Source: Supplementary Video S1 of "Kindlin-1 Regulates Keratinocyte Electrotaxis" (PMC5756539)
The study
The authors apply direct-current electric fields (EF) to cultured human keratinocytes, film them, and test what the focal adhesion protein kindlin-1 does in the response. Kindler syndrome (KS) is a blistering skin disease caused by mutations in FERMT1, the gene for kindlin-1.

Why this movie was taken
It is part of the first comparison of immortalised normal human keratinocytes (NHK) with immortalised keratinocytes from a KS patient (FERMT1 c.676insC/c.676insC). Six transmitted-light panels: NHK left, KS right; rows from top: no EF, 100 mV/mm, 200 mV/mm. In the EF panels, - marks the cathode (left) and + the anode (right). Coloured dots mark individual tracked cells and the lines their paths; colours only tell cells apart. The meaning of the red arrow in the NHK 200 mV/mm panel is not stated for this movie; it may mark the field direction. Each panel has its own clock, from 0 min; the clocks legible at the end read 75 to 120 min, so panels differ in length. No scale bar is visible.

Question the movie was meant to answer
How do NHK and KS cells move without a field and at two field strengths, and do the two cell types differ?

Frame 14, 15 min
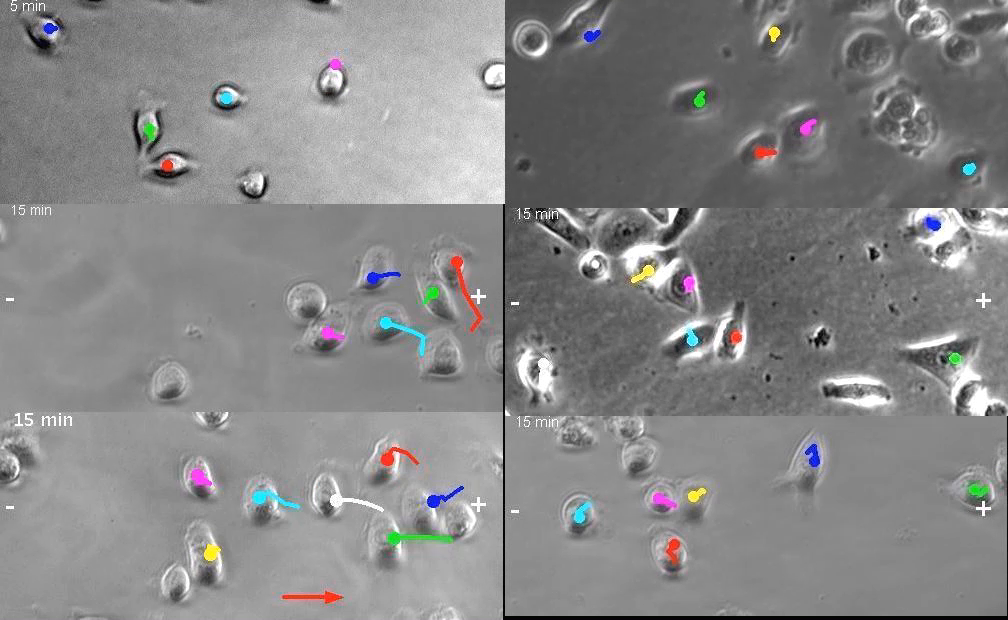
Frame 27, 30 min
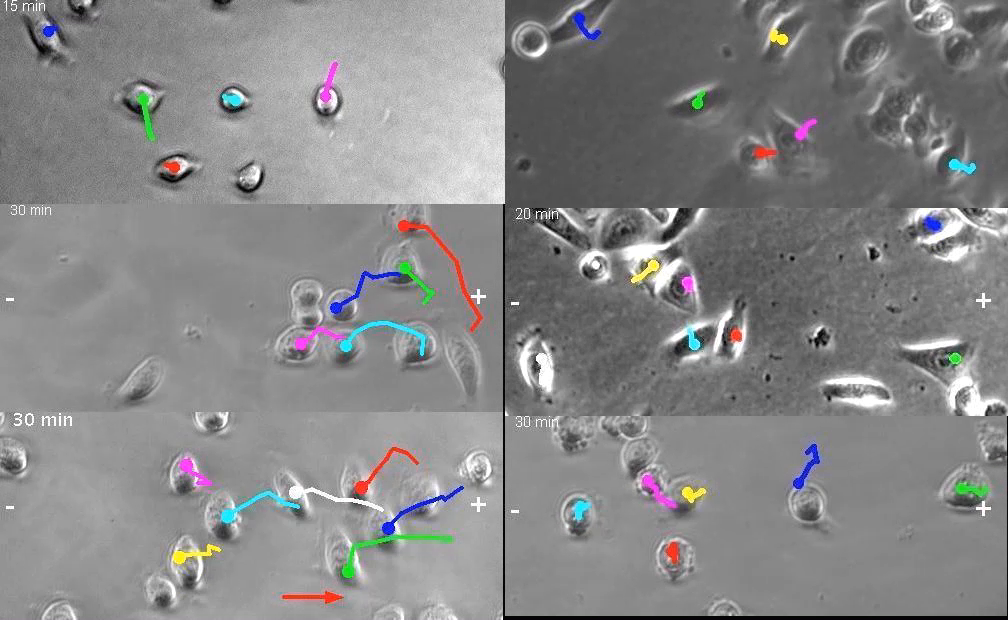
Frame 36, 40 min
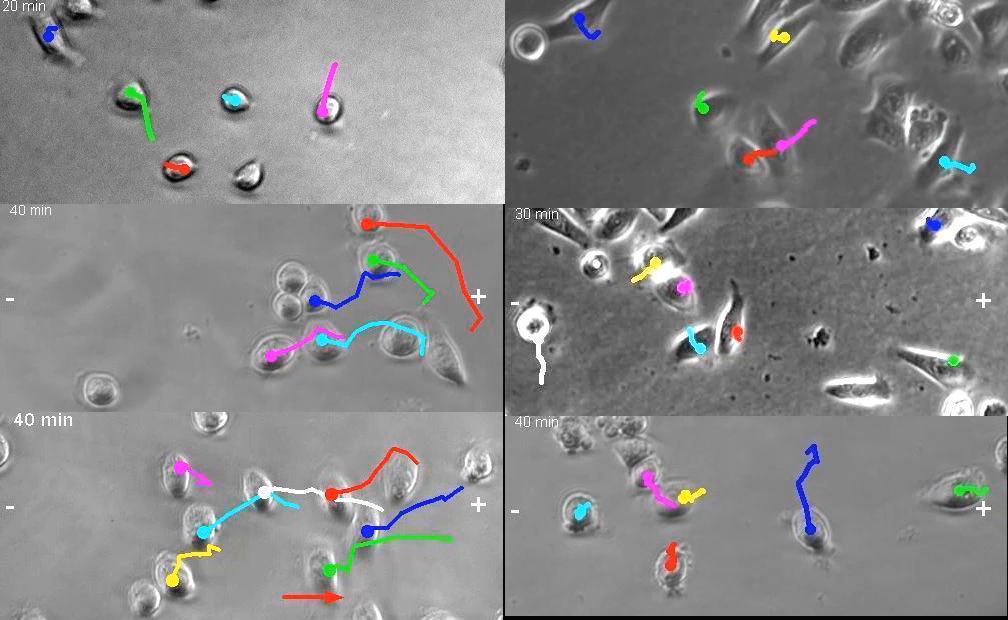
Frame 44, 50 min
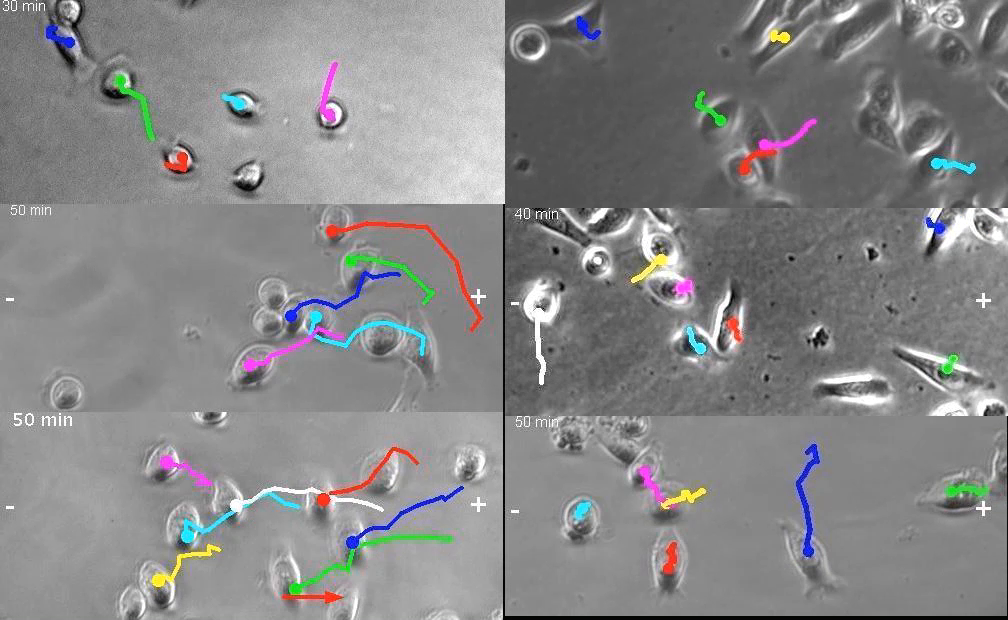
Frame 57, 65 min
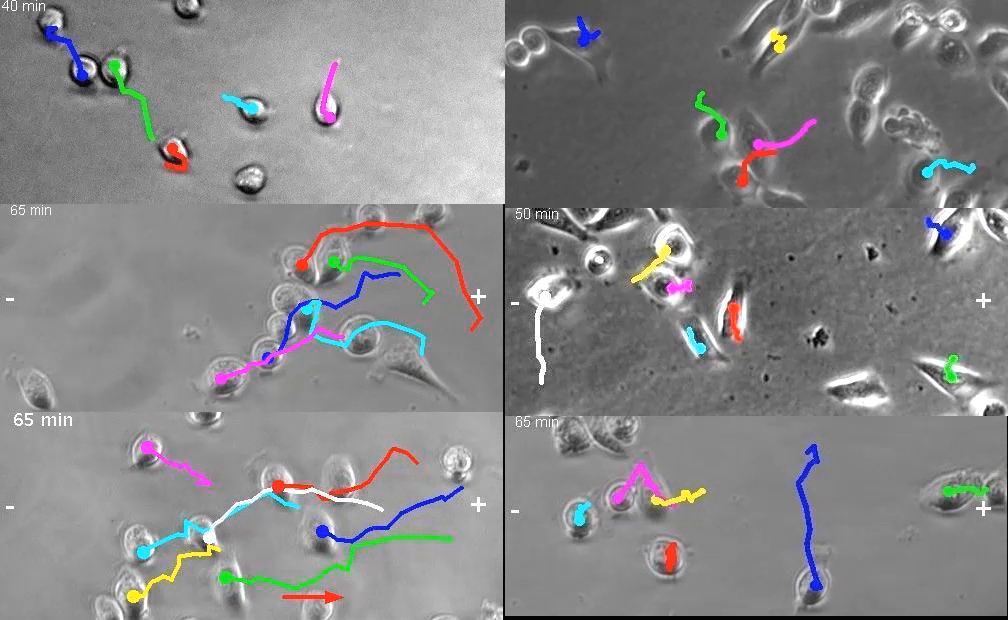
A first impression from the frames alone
Repeated rounding and elongation, roughly every 30 min, in a KS cell inside the field. Seen: this cell is tailed at about 15 min, rounded at 25-30, long-tailed at 40-50, rounded at 55-60, elongated at 65-75, and rounded from about 85 min. Some of its larger steps, around 50-55 and 75-85 min, fall in the intervals when it loses its elongated shape. The notes describe these events singly, not as a cycle. Inference: the cell may move like an inchworm by stretch, adhesion failure and recoil, with weak integrin activation setting the cycle. In that case the field cannot steer it because each front collapses before it is stabilised. A cycle of about 30 min rests on one cell and three roundings, so it could be chance.

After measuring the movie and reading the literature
Kindler cell rounds and stretches; no proven cycle
One skin cell lacking kindlin-1 in an electric field twice rounded up and stretched out again before staying round, but this shows no reliable clock, is not how the cell gains distance, and similar shape changes occur in cells that do have kindlin-1.

The claim needs a regular period, a link between rounding and displacement, and absence from kindlin-1-positive cells. None passed. A fourth test, imaging adhesions in the moving cell, cannot be run on these movies.

Keratinocytes from a Kindler syndrome patient lack kindlin-1, which helps integrins grip the substrate. The first reader saw one such cell, in a 200 mV/mm field, round and stretch about every 30 min and suggested an inchworm cycle.

The shape changes are real. In 24 images 5 min apart the cell is tailed at 10-20 min, blebby and round at 25-30, tailed at 40-50, round at 55-60, elongated at 65-75, blebby at 80, then round to the end. Aspect ratio runs from about 1.2 to 2.3. That is three roundings in one cell, two of them followed by re-elongation.

The period is not established: noise gives as strong an autocorrelation 9% of the time, and three random onsets look as even 23% of the time. The inchworm is not supported: the two largest steps do fall where length is lost, but one carries the cell forward and the other back; over 17 steps displacement is unrelated to shape, and from 15 to 50 min the cell travels alike whether round or long.

Nor is the alternation special to Kindler cells. In Video S5 a control normal cell goes from elongated to compact to elongated, and in S3 a rescued cell does too, though without obvious blebbing. KS and integrin-binding-dead cells in S3 alternate. Most telling, a normal cell in 50 ug/ml beta1-blocking antibody blebs, rounds, stretches, rounds and stretches again, while the one at 25 ug/ml does not. Each is a single cell, judged by eye.

The best account is irregular collapse and respreading, probably made more severe by weak beta1 adhesion; the cause is inferred. The paper plots short-lived random protrusions and low active beta1 in KS cells. An independent KS line shows many rapid shape changes and fast adhesion turnover, the nearest published result. Partial adhesion loss is known to trigger rounding; in fish keratocytes rhythmic shape oscillation belongs to strong adhesion, so weak grip is not an obvious clock.

Two separated KS cells seemed to change together (r = 0.53), but after allowing for six possible pairs p is 0.13, and green and cyan cells do not follow.

Verdict: a real but ordinary shape instability; periodicity, inchworm locomotion and KS specificity are not shown.

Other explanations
1. True ~30 min inchworm cycle set by weak integrin activation: about 4%. For: onsets t25, t55, t80 in 1 cell. Against: p = 0.09 autocorrelation, 23% chance of such spacing, no step-shape link, steady travel from t15 to t50 whether round or long, and the second collapse reverses the cell.
2. Panel-wide disturbance (medium, current, focus): about 8%. For: focal and red KS cells, not touching, both bleb at t25-30 and t80 and lengthen at t45-50 and t70; r = 0.53, p = 0.016 for this pair alone. Against: allowing for choice among 6 pairs of 4 cells p = 0.13; focal-green -0.19, red-green -0.20, focal-cyan -0.07, red-cyan -0.04; no sharpness or brightness jump at t25 or t80.
3. Ordinary protrusion/retraction of any crawling keratinocyte, unrelated to kindlin-1: about 25% as sole cause. For: NHK IgG and KS_WT cells also alternate. Against: those show no obvious blebbing or full rounding; counts are 1 cell each.
4. Mitotic rounding: below 3% for the first two roundings (reversed in 10-15 min, no division); not excluded for the last.
5. Last rounding is detachment or decline: about 40% for that event; smooth, ringed, almost still at t105-115.
6. Overlay or edge artefact: rejected for the main alternation, visible by eye; affects AR after t90 and at t65-75.

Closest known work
Nearest: PMC3679067 (opened): another KS keratinocyte line, no field; 'very motile', 'many rapid shape changes', few fast-turning-over focal adhesions. Same: unstable shape with weak adhesion. What is left as new: only that whole-body rounding and re-elongation recur in a KS cell inside a field (2 complete episodes in 1 cell), without proven period or mechanism.
PMC5756539 (source, opened): short-lived random KS pseudopods in the field; its own S5 movie shows the same kind of alternation in a P5D2-treated NHK cell.
PMC10165398 (opened): partial adhesion loss triggers active interphase rounding; enzymatic detachment, not migration.
PMC3086868 (opened): fish keratocytes; 100-400 s shape oscillations at HIGH adhesion, low-adhesion cells small, round, variable - against weak adhesion as a clock.
PMC10881163 (opened): fibroblasts move discontinuously with abrupt tail retraction, keratinocytes persistently.
PMC4749172 (abstract only): weakly adherent blebbing carcinosarcoma cells electrotax efficiently - against rounding in itself preventing steering.
PMC2751541 could not be opened.

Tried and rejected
- Periodicity: autocorrelation p = 0.09, equal spacing by chance 23%.
- Step-shape coupling: none.
- Synchrony: p = 0.016 uncorrected, 0.13 for best of 6 pairs; no correlation with green or cyan.
- KS specificity: came out against - NHK IgG and KS_WT cells also alternate, more mildly.
- First AR run misread the overlay as shape after t90; first tracking of the red cell merged with neighbours and was redone by watershed, still failing at t55.
- Automatic AR in NHK 200 mV/mm and S2: most cells touch, few usable.
- KS no-EF and KS 100 mV/mm panels viewed only; the no-EF clip jumps back at frame 100. At 100 mV/mm the red KS cell goes from elongated to round and stays round.
- Focus/brightness: no step at t25 or t80, though cyan's sharpness falls from about 40 to 8 over the movie.
- S5, S6 and KS_WT in S3 were judged by eye only; S5 at about every second image.
- Searches found no ~30 min KS or keratinocyte cycle.
- Cannot be run here: adhesion/active beta1 imaging, faster sampling, many cells per genotype.

